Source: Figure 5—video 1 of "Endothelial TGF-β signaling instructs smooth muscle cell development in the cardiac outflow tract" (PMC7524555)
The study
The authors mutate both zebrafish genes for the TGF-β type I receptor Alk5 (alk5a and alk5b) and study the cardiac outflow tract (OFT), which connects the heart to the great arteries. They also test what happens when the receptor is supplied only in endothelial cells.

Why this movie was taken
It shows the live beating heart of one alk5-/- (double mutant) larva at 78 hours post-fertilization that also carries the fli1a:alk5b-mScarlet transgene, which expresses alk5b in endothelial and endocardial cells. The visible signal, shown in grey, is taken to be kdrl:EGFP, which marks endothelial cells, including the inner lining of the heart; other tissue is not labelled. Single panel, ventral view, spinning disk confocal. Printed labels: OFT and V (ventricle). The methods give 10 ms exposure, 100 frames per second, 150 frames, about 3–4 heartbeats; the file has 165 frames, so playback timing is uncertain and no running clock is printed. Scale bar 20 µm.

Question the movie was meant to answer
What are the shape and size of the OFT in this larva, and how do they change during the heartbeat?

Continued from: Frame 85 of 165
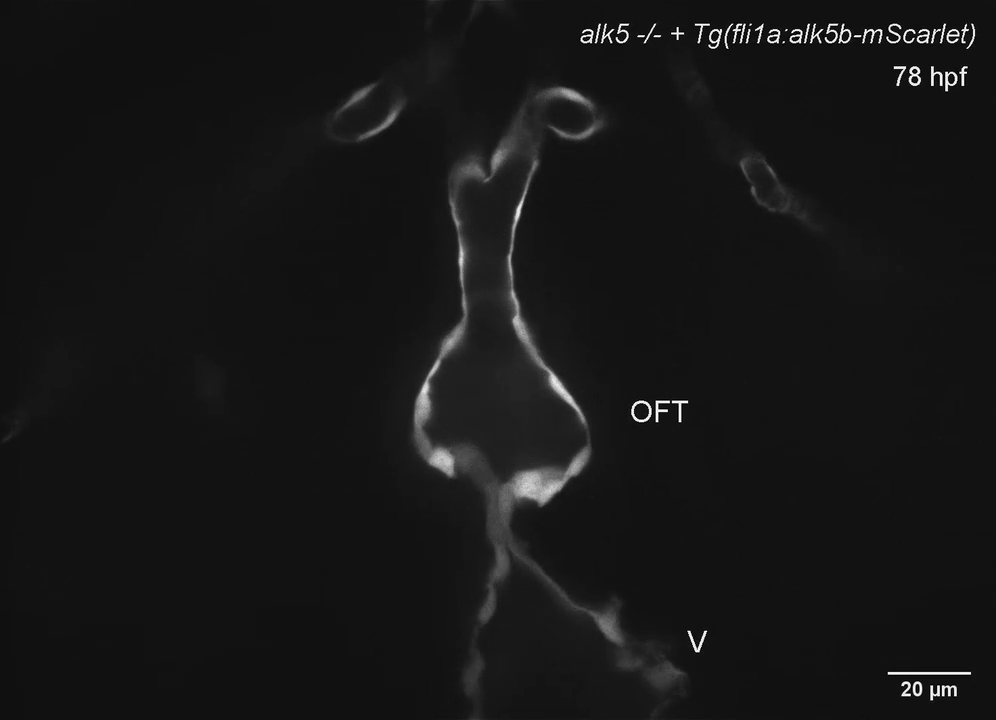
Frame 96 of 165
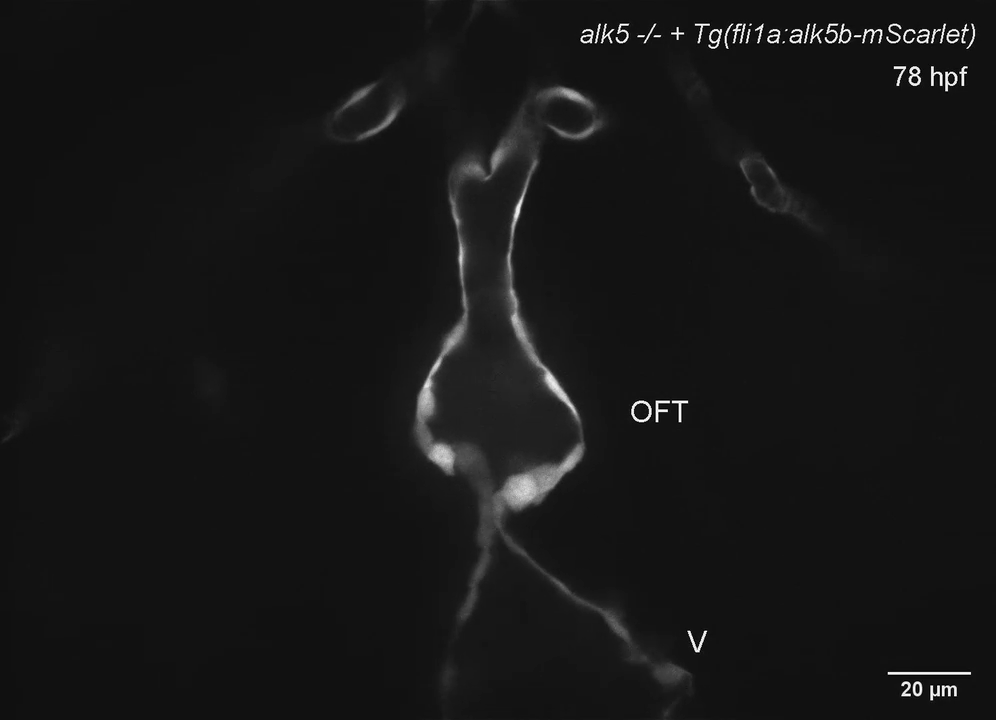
The ventricle probably passes from the end of contraction into relaxation here, releasing the squeeze on its outlet while the OFT nears its resting size. On one side, the endocardium loses its crumples gradually. On the other, it stays wavy until the last few frames, then straightens and swings outward by about 6 µm at its far end. Slack lining being pulled taut by lengthening, unlabelled myocardium explains both changes. The contact between the folds shortens from about 15 to 8 µm, peeling from the ventricular end, and shifts 2–3 µm sideways with the swinging wall. No clear gap crosses it yet, so backflow is not evident.

The OFT narrows slowly from about 42 to 41 µm, mainly on the side that stretched during filling, and the endothelial cells at its base there look rounder. Wall recoil with drainage to the arches fits this, and the neck stays near 12 µm. Relaxation again begins about 60 frames after its first appearance, with the OFT still close to its earlier 40 µm minimum.

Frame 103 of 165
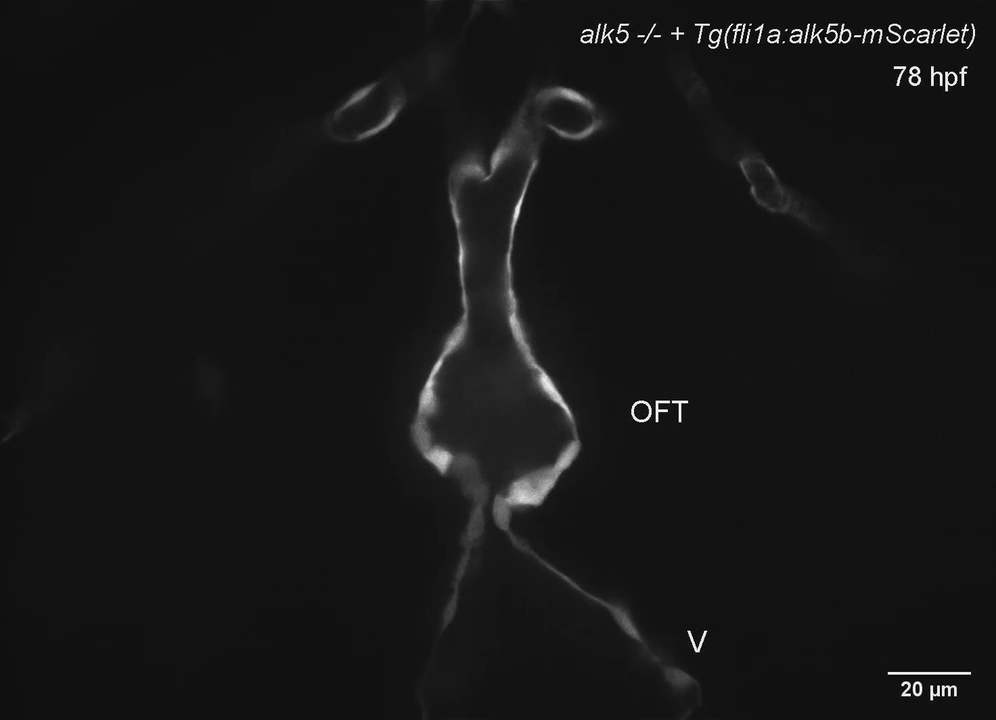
The relaxing ventricle again pulls the OFT-base folds apart, repeating the diastolic gap of the first beat. One endocardial wall swings outward steadily, by about 6 µm toward its far end, while the opposite wall, already taut, moves only about 2–3 µm. As the first wall swings, a seam appears between the folds early in the interval, widens to only about 1–1.5 µm, and then holds. One fold now stands free as a short, thick flap, with little sign of leaflets long enough to overlap. Pressure is probably still low in the ventricle, so blood could leak back, although contact above or below this plane might still limit it.

The OFT stays near 41 µm wide. Both its sides shift about 1 µm the same way, so the relaxing ventricle is probably towing the chamber, with little further recoil. The neck narrows slightly to about 11 µm, and the base flattens and becomes more angular, as in the first beat, suggesting low wall tension. The OFT is therefore close to its 40 µm resting minimum again, with no collapse to indicate a large leak.

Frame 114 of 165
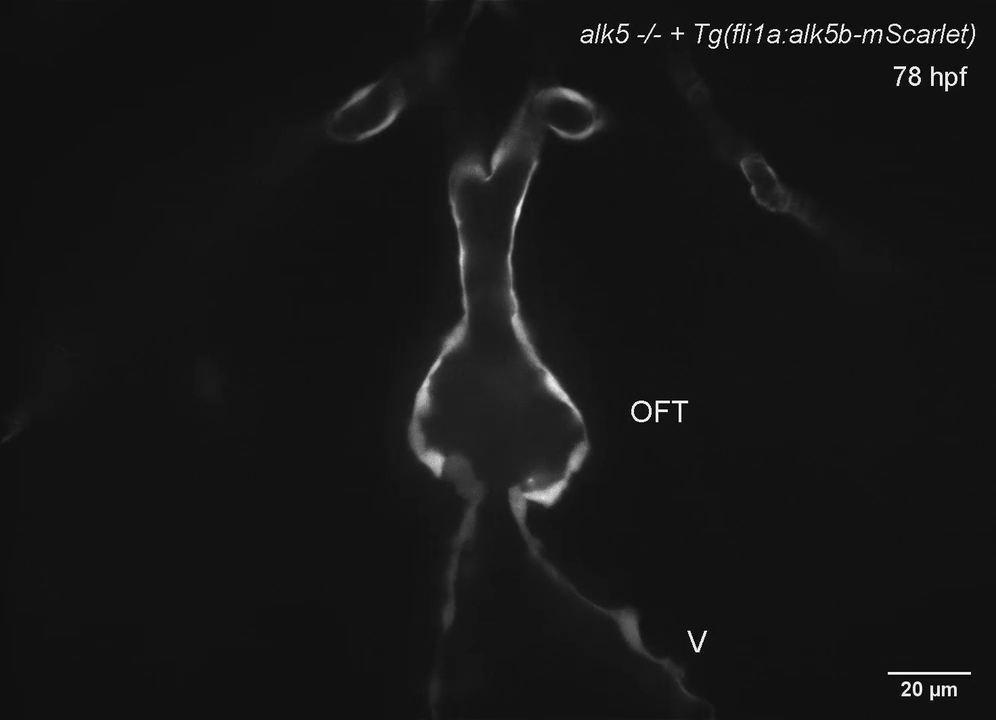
The ventricle completes its relaxation and then probably starts its third ejection of the sequence, with the OFT refilling from its resting size. For about six frames both endocardial walls still edge outward near the outlet, by about 2 µm, while the OFT settles to 40 µm and the gap stays near 1 µm. The turn then comes quickly. The ventricular wall carrying the thickened patch, probably a cell body, ripples near the fold, bends inward and its patch bulges; within a frame or two the inlet begins to widen, and the chamber follows a frame or so later. Over the last four frames the inlet reaches about 5–6 µm, mostly by displacement of the fold on that side, and the chamber about 44 µm. Slackening that slightly leads opening fits unlabelled myocardium shortening first and raising pressure, with blood then pushing the fold aside, though the lead is only a few frames.

Thick endothelium at the OFT base thins as the outline rounds, again mostly on the side that stretched before, suggesting a lasting asymmetry in wall support or inflow. The neck dips to just under 11 µm and then widens to about 11.4 µm, following the chamber. Filling recurs about 60 frames after the previous stroke, from the same 40 µm baseline, so the wall had recoiled fully between beats.

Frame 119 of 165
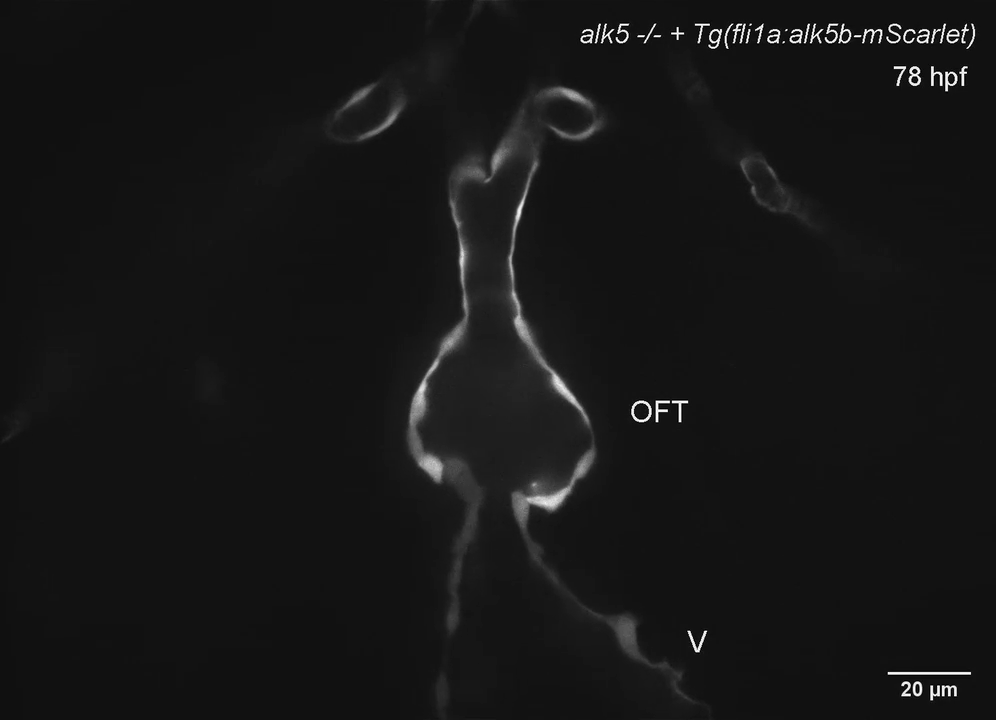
The ventricle keeps ejecting into the OFT, whose wall takes up the stroke quickly and then resists further stretch. The chamber widens from about 44 to nearly 46 µm, with more than half of that in the first two frames, and its base on the stretching side moves about 1 µm or more toward the ventricle. The passage opens slightly, from about 5–6 to 6–7 µm. Ventricular endocardium still draws inward by up to about 2 µm at the far end of one wall and crumples further on the other, so myocardium is probably still shortening. The slowing could mean that the wall stiffens as it stretches or that rising pressure speeds drainage to the arches; the lining alone cannot separate these.

The opposite side of the chamber barely moves. The neck widens a little, from about 11.4 to 11.6 µm, and its junction with the chamber from about 12.5 to 13.2 µm, so the stretch again extends into the vessel. This third stroke repeats the same lopsided expansion to a similar width, which favours a lasting local difference in wall support or inflow over chance variation between beats.

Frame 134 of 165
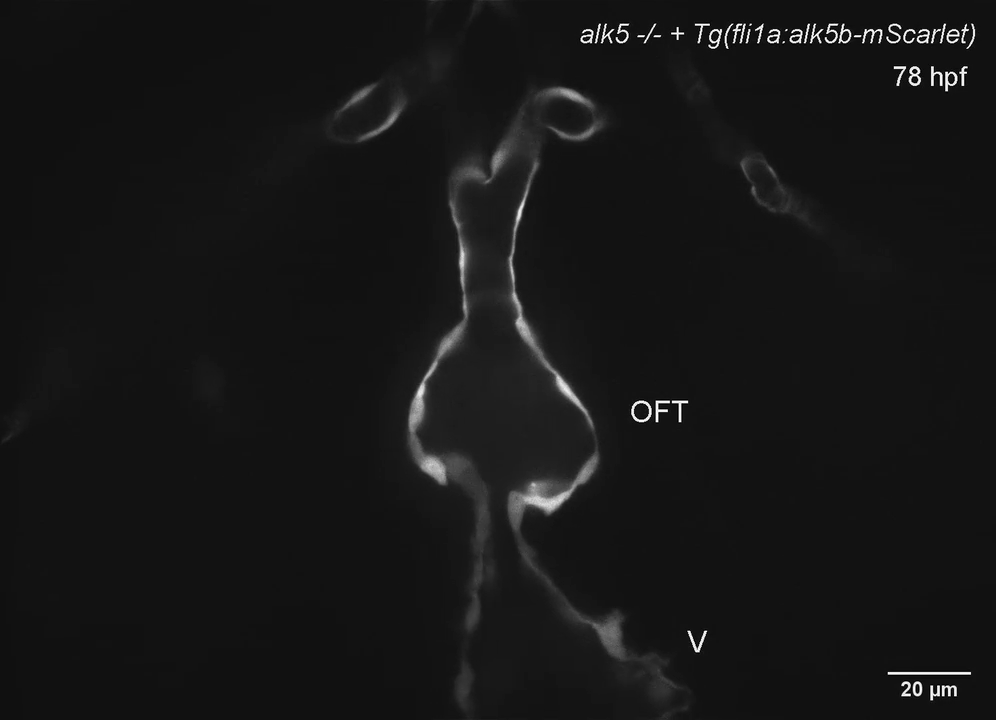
In the second half of this ejection the OFT acts mainly as a conduit. The ventricle keeps shortening, but the chamber stores little more blood, so most of what still enters is probably leaving for the arches. Both ventricular endocardial walls draw inward steadily, by about 4–5 µm toward their far ends. One gathers into folds around its thickened patch, as expected of a passive lining on shortening, unlabelled myocardium. Meanwhile the OFT creeps by under 1 µm to about 46 µm, again mainly on the side that stretches, while its neck gains only about 0.1–0.2 µm.

The passage narrows from about 6–7 to 4 µm, mostly as one fold moves in, while the chamber remains full. Outlet narrowing therefore precedes recoil for a third time, as expected if muscle rather than backflow starts the closure. Peak width again stops near 46 µm, so the stretch limit is reproducible, though whether the wall or faster drainage sets it remains open.

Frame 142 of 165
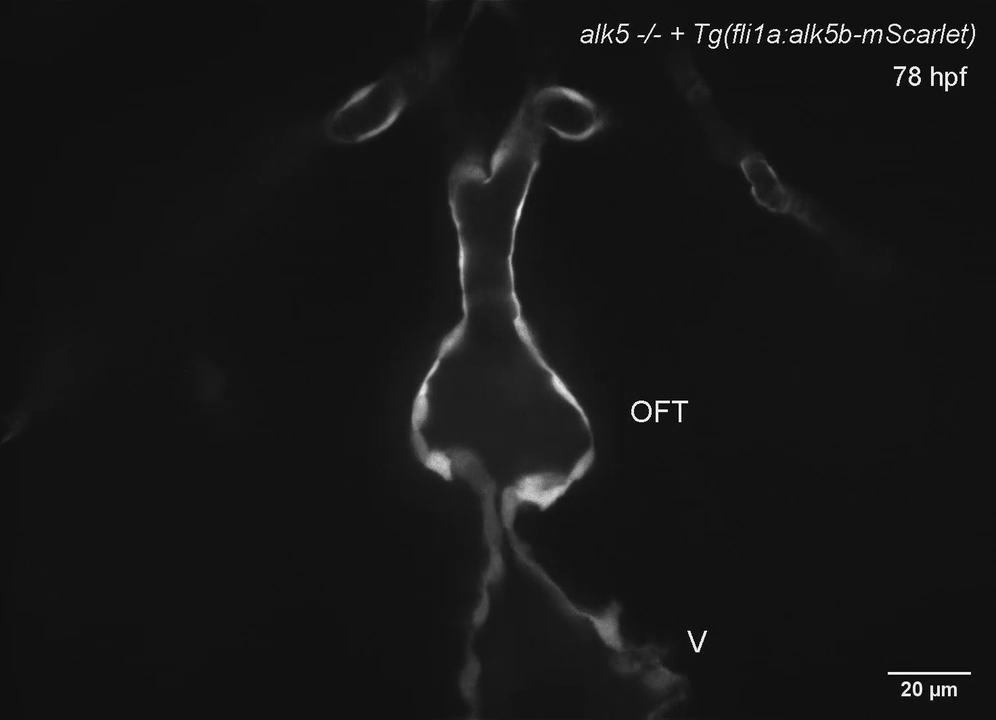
The ventricle is again squeezing its outlet nearly shut at the end of the stroke, and the OFT has just tipped from holding blood to giving it up. The passage narrows fairly steadily from about 4 to 1 µm or less. It is already down to about 2 µm before the chamber clearly shrinks; then the OFT drops from about 46 to 44 µm. Endocardium on one side of the outlet moves in by about 3 µm while both ventricular walls farther away shift by only 1–2 µm, so unlabelled muscle around the junction probably does most of the closing.

Both sides of the OFT move inward, its base lifts by about 1 µm and the endothelium there thickens, as expected when a stretched wall shortens. Drainage to the arches probably now exceeds the fading inflow. The passage may still be slightly open, so a little backflow cannot be ruled out. The neck stays near 12 µm. The wall therefore begins recoil from the same peak in a third beat, again roughly 60 frames after the last.

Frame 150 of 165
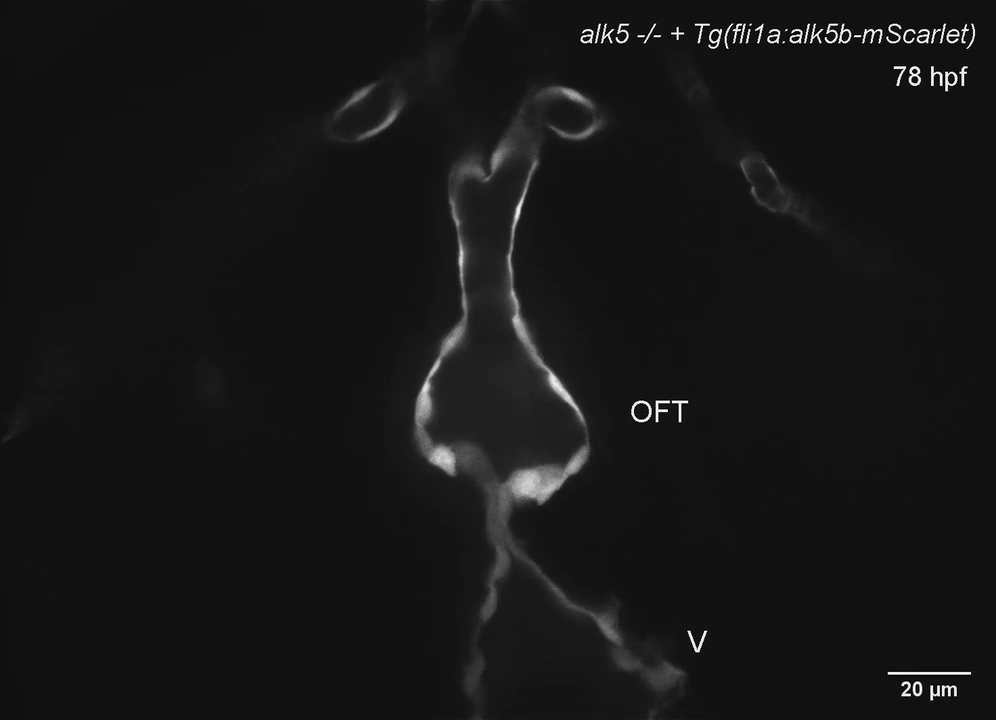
The ventricle's outlet appears to seal for the third time, and the OFT continues to recoil behind it. The remaining gap of under 2 µm is almost gone within about three frames, and its faint seam then fades as the endocardial folds press together along roughly 12–15 µm. One wall again does most of the travelling, about 2 µm, while the ventricular lining farther away shifts by about 1 µm or less and stays crumpled. A local squeeze by unlabelled muscle around the outlet therefore remains the best explanation, and the ventricle has probably not begun to relax.

The chamber narrows steadily from about 44 to 42 µm, moving in on both sides, and its base lifts by 1–2 µm with the endothelium still thick. Much of this follows closure, so the shrinkage probably reflects drainage to the arches. The neck stays near 12 µm. Closure recurs about 60 frames after the last, at a similar OFT width, so the coupling of outlet closure and wall recoil holds across three beats.

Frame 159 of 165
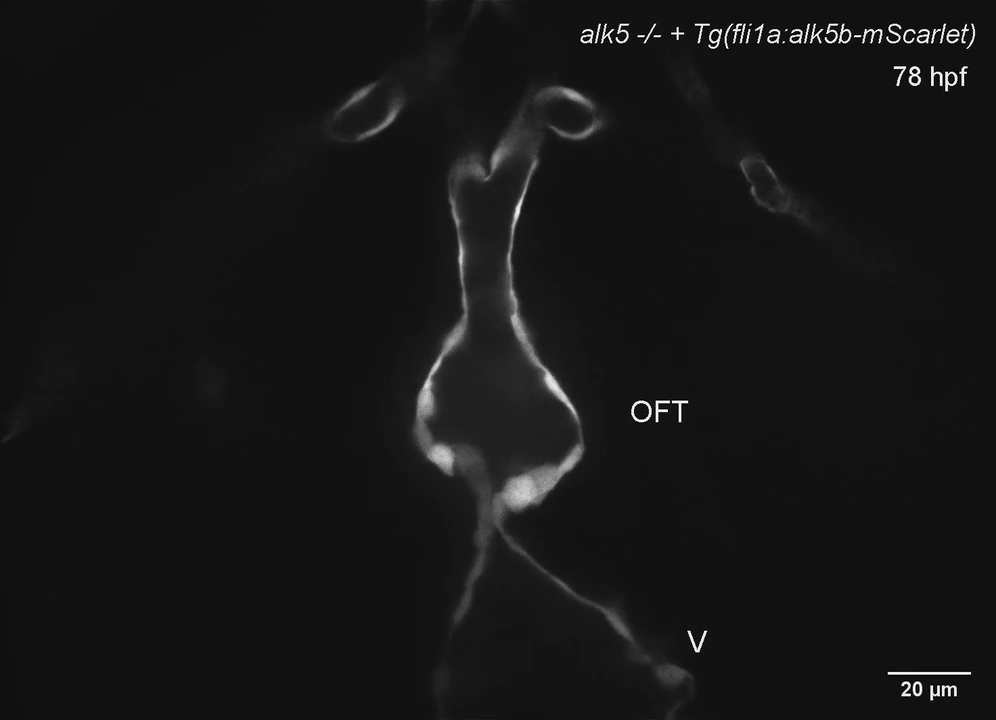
The ventricle probably crosses from late contraction into relaxation for the third time, releasing its outlet while the OFT settles toward its resting size. One endocardial wall loses its crumples gradually and becomes a thin, straight line. The opposite wall stays wavy until about the last four frames, then straightens and swings outward by roughly 8 µm at its far end, consistent with unlabelled myocardium lengthening and pulling slack lining taut. The contact between the folds peels from the ventricular end, shortening from about 15 to 8 µm, and shifts 2–3 µm with the swinging wall. No clear gap crosses it yet, so the seal may still hold and backflow is not evident.

The OFT narrows slowly from about 42 to 41 µm, almost entirely on the side that stretched during filling, while the neck stays near 12 µm. Stretch and late recoil therefore share one side, supporting a local difference in wall compliance, though tilt remains possible. Relaxation again begins about 60 frames after the last.

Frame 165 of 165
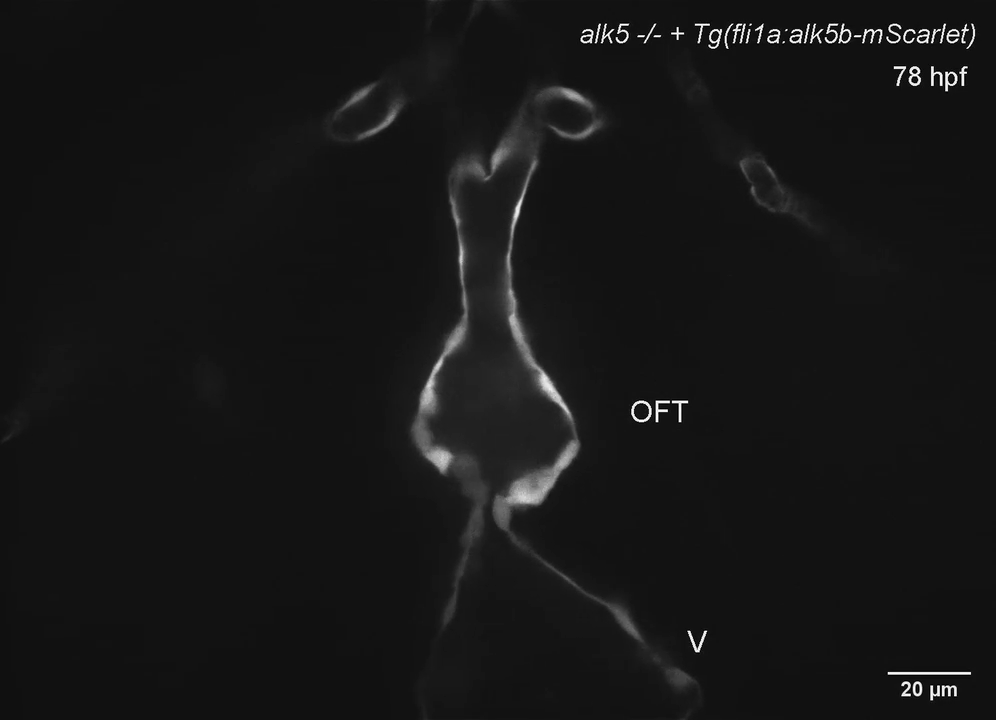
The relaxing ventricle pulls the OFT-base folds apart for a third time, at the same point in the cycle as before. One endocardial wall swings outward by another 4–5 µm at its far end, while the opposite, already straight wall moves about 2 µm. A seam appears between the folds within the first few frames and reaches only about 1 µm, then nearly holds. One fold again stands free as a short, thick flap. Lengthening, unlabelled myocardium towing the folds remains the best explanation; some backflow is possible, but flow is not visible.

The OFT returns to about 41 µm, its base becoming more angular as wall tension probably falls, and the neck narrows with it to about 11 µm. Over three beats, the chamber has therefore stayed within 40–46 µm, expanding by about 15% and recoiling to the same minimum between strokes. In the study's companion movies at the same age, one wild-type OFT spans about 38–46 µm and one alk5 mutant OFT about 70–78 µm. Endothelial alk5b is thus compatible with a near wild-type size and pulse, but single larvae cannot establish rescue and the supporting wall remains unseen.

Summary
The ventricle drives a repeating cycle in which the OFT stores part of each stroke and releases it. As unlabelled myocardium probably shortens, it gathers the endocardium into ripples, and blood pushes the OFT-base folds apart by up to 6–7 µm. The chamber widens from 40 to about 45–46 µm within about seven frames (50–56 and 111–119), then creeps to just over 46 µm while inflow and drainage to the arches are probably near balance. The outlet narrows before the chamber recoils, and the folds appear to seal at about frames 19–21, 81–83 and 143–145. The OFT shrinks slowly, starting just before the seal. As the ventricle relaxes, the endocardium straightens and the folds part by only 1–2 µm (frames 44, 103, 165), when some backflow is possible but not visible. One cycle takes about 61–62 file frames. Every tenth file frame repeats its neighbour, so the 165 frames hold about 149 acquired ones and a cycle is about 55 of them: roughly 0.55 s, or 110 beats per minute, at the stated 100 frames per second.

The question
The OFT is a pear-shaped chamber, roughly 45 µm long and widest near its base, tapering to a vessel of about 11–12 µm. Its lining spans 40 µm at rest (frames 45–49, 109) and 46 µm when distended (frames 1, 69, 134), a rise of about 15%. It becomes rounder when full and more angular when slack, and recoils to the same minimum between beats without progressive ballooning. In the companion movies at 78 hpf, one wild-type OFT spans about 38–46 µm and tapers similarly, whereas one alk5 mutant OFT is a broad sac of about 70–78 µm with no narrow vessel in view. This larva therefore resembles the wild type in size, shape and pulse, which supports rescue by endothelial alk5b. It is one larva of each kind in one optical plane, with no volume and no labelled outer wall.

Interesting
1. About three quarters of the widening occurs on one side of the OFT, where thin endothelium stretches between thicker patches. Local wall compliance, an off-centre jet or towing by the ventricle could explain it. The wild-type OFT also widens mainly on one side, so lopsided filling is probably not a defect of this larva. Fast volumetric imaging with smooth muscle and elastin markers, plus blood-cell tracking, would separate the causes.

2. The outlet closes by pressing endocardial folds together over 12–15 µm, then parts slightly during relaxation, well before ejection. The wild-type outlet also closes along a long contact and also opens narrowly before its OFT fills, for a shorter time. Distinct leaflets are first delineated at about 86 hpf in wild-type zebrafish [PMC11998914], so muscle may act as a sphincter squeezing bulky valve primordia. I am moderately confident of the squeeze, but not of leakage, nor that the longer opening here reflects delayed valve growth and not simply a slower beat. Myocardial reporters, calcium imaging and flow tracking could test this.

3. The downstream vessel pulses with the chamber, but less: its narrowest part widens from about 10.8 to 11.7 µm (8%) and the stretch farther along by about 6%, against 15% in the chamber, while vessels to the side keep their width. Distension therefore fades with distance and is not confined to the chamber. A stiffer wall, or lower wall tension at smaller radius, could cause the gradient. The gradient is measured, the explanation speculative. Pressure measurements and matrix staining, or local elastin disruption, could test it.

